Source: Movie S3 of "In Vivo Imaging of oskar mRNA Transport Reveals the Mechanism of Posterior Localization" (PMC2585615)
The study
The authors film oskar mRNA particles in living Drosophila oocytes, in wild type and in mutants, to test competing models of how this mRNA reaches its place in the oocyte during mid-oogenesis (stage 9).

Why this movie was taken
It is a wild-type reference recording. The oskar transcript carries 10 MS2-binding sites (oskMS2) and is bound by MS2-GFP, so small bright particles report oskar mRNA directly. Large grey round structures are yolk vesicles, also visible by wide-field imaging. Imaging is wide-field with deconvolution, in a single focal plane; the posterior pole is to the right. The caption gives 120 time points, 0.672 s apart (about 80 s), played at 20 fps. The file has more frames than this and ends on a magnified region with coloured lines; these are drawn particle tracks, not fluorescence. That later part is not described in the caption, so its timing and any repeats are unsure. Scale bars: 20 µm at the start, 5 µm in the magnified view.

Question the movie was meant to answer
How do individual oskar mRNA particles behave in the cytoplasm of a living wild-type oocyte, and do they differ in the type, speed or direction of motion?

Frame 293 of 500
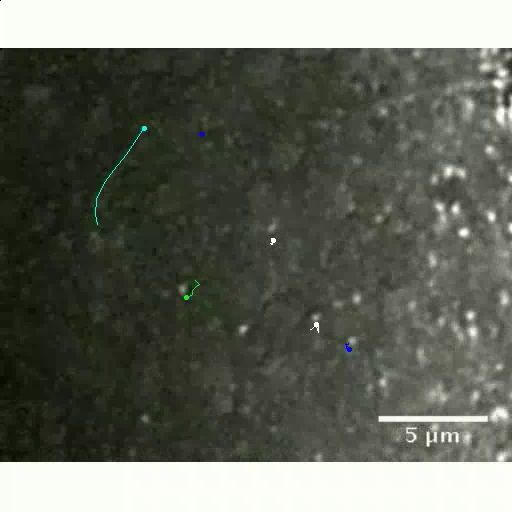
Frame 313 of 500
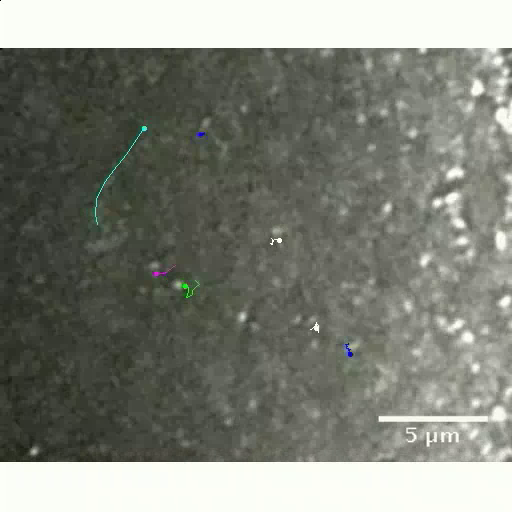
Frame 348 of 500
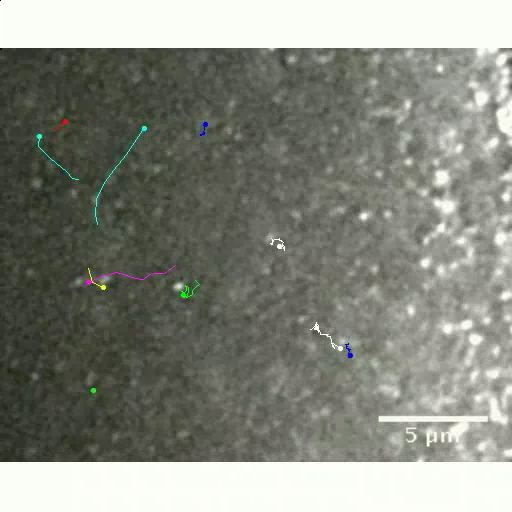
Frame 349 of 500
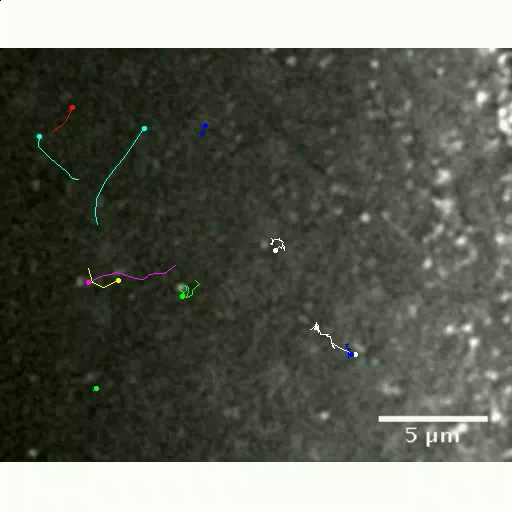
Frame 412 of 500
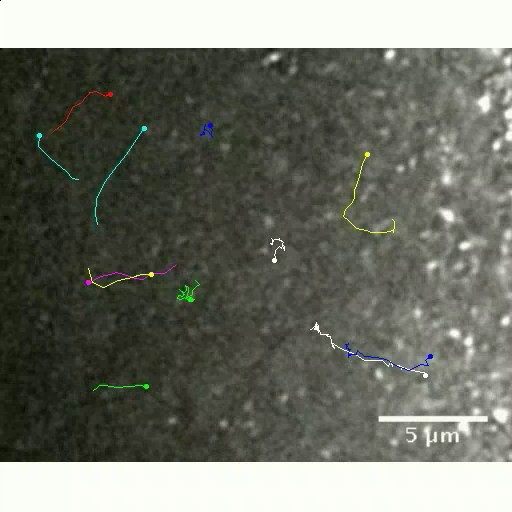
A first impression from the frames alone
A long-stationary particle starts running just after another particle passes it. The second particle stayed within about half a micrometre for nearly 30 s. The creeping particle reached it, passed it and ran poleward; within several time points the second started, followed almost the same route and overtook it. Beyond sharing a track, the timing raises the possibility of a common trigger: a microtubule that had just grown into reach, a local burst of motor activation, or contact between the two complexes. Coincidence is a serious alternative with one event.

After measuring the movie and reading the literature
Two RNA particles leave one spot in succession
In one living fly egg cell, one oskar RNA particle reached another that had been parked for half a minute; one ran off at once and the other followed almost the same route about four seconds later, but the recording skips at that moment, so this single event cannot show which left first or whether one set off the other.

The decisive tests are missing. Triggering needs start rates after passages against time-shuffled controls, the depth of both particles and labelled microtubules. There is 1 event, in 1 oocyte, in 1 plane, so none could be run. What follows is a description of that event.

oskar RNA particles in the stage 9 oocyte alternate between sitting still and running. I followed the pair in the clean close-up (frames 141-260), since the coloured version repeats each time point and its dots are offset. The parked particle is visible at all of the first 44 time points, within 0.34 µm of its mean position for about 29 s. A second creeps in from time point 33. They overlap at time point 45. One spot then runs poleward about 1.5 µm and halts. The other stays at the parking site until time point 50, then follows at a steady 0.7 µm/s, meets the halted spot at time point 53, and a spot continues beyond. The departures are about 4 s apart.

Three measurements go against the first reader's wording. The meeting coincides with a discontinuity: brightness falls 42%, texture changes most of all steps, and particles shift as far as they normally do in two intervals. Identities cannot be carried across it: keeping them needs a 0.91 µm jump, swapping needs 0.65 and 0.41 µm. If swapped, the parked particle left first. And the routes stay 0.11-0.16 µm apart (from a check positions), so one track or two close ones cannot be told apart.

I favour a shared microtubule or bundle with independent starts (about 70%). The paper reports particles following each other on one track and shows that runs need microtubules; later work ties run onset to motor association on the individual particle (PMC5286366). It does not explain why both left so soon after the meeting. Triggering by contact or through the lattice, where cooperative kinesin-1 binding is known in vitro, gets about 8%.

Counts give no support to a general trigger. A search loosened until it could detect this event found 1 of 6 starts after a passage in this movie at the middle threshold, the target itself, and no valid second case in S1, S2 or untreated S6, where starts are few. S4 shows a shared path only; S1's drawn tracks hold an unchecked lead.

Nearest known is the source paper's own track sharing. What is left as new is the close timing in a single event, cause undetermined.

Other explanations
1. Coincidence on unrelated tracks: about 10%. For: one event, chosen after the fact; most detected starts had no passage. Against: close parallel routes over more than 1.5 µm.
2. Contact or lattice effect (A's arrival, or its kinesin, releases B): about 8%. For: one particle leaves within a time point of the meeting; kinesin-1 binding promotes more kinesin-1 binding in vitro (PMC10022682). Against: that review says it is not known whether one or a few walking motors do this; no contact beyond overlap in projection; depth unknown; most starts detected in S3 had no passage before them.
3. Skip, focus change or identity error creates the apparent passing: about 10% as main cause, and it certainly contributes. For: the discontinuity falls on the meeting. Against: the second departure (tp 50-51) comes well after it, at steady speed.
4. Flow carrying both: about 2%. The two move at different times while a neighbour at (375,363) stays put; frame shift at the step is 0.3-0.6 px.

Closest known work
Nearest: PMC2585615 (passages read): same cell and particles following one another on a track; it does not treat restart timing.
PMC5286366 (passages read): ex vivo oskar particles; a kymograph shows Khc associating before and during a run, with onset of motility marked. Same: a particle begins a run. Differs: linked to motor association, not to a passing particle.
PMC10022682 (passages read): review of cooperative kinesin-1 binding through the lattice, including beads carried by several motors, in vitro; a possible mechanism, not shown for RNA particles.
PMC5643094, PMC3823658, PMC7873188: search openings only.
Left as new: only the close timing of two departures after a meeting, in one event. Five of ten searches were used, so absence from print is not established.

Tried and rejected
Needed and not available: start rate after passages against time-shuffled controls (not run; too few starts, only one credible start after a passage), depth of the two particles (single plane), labelled microtubules or plus ends (none).
First automated count failed its positive control: the target was not flagged, so its zeros for S3 are not used. Second version (0.8 µm, prior 8 tp; loosened until it could detect the target) gave, in S3, starts with passage 4 of 19 (expected 1.31), 1 of 6 (0.27), 1 of 3 (0.01). Not evidence for triggering: the single hits are the target itself; of the 4, one is a probable mislink at (374,362) and two, near (350,270), lie in a field of faint, blinking spots. Read the other way, 15 of 19, 5 of 6 and 2 of 3 starts had no passage (each count includes (374,362), or other likely mislinks), which counts against passage as a usual trigger. S1 hit at the scale-bar label. Automatic reading of drawn dots failed. Full-field frames not used for tracking (strong compression).

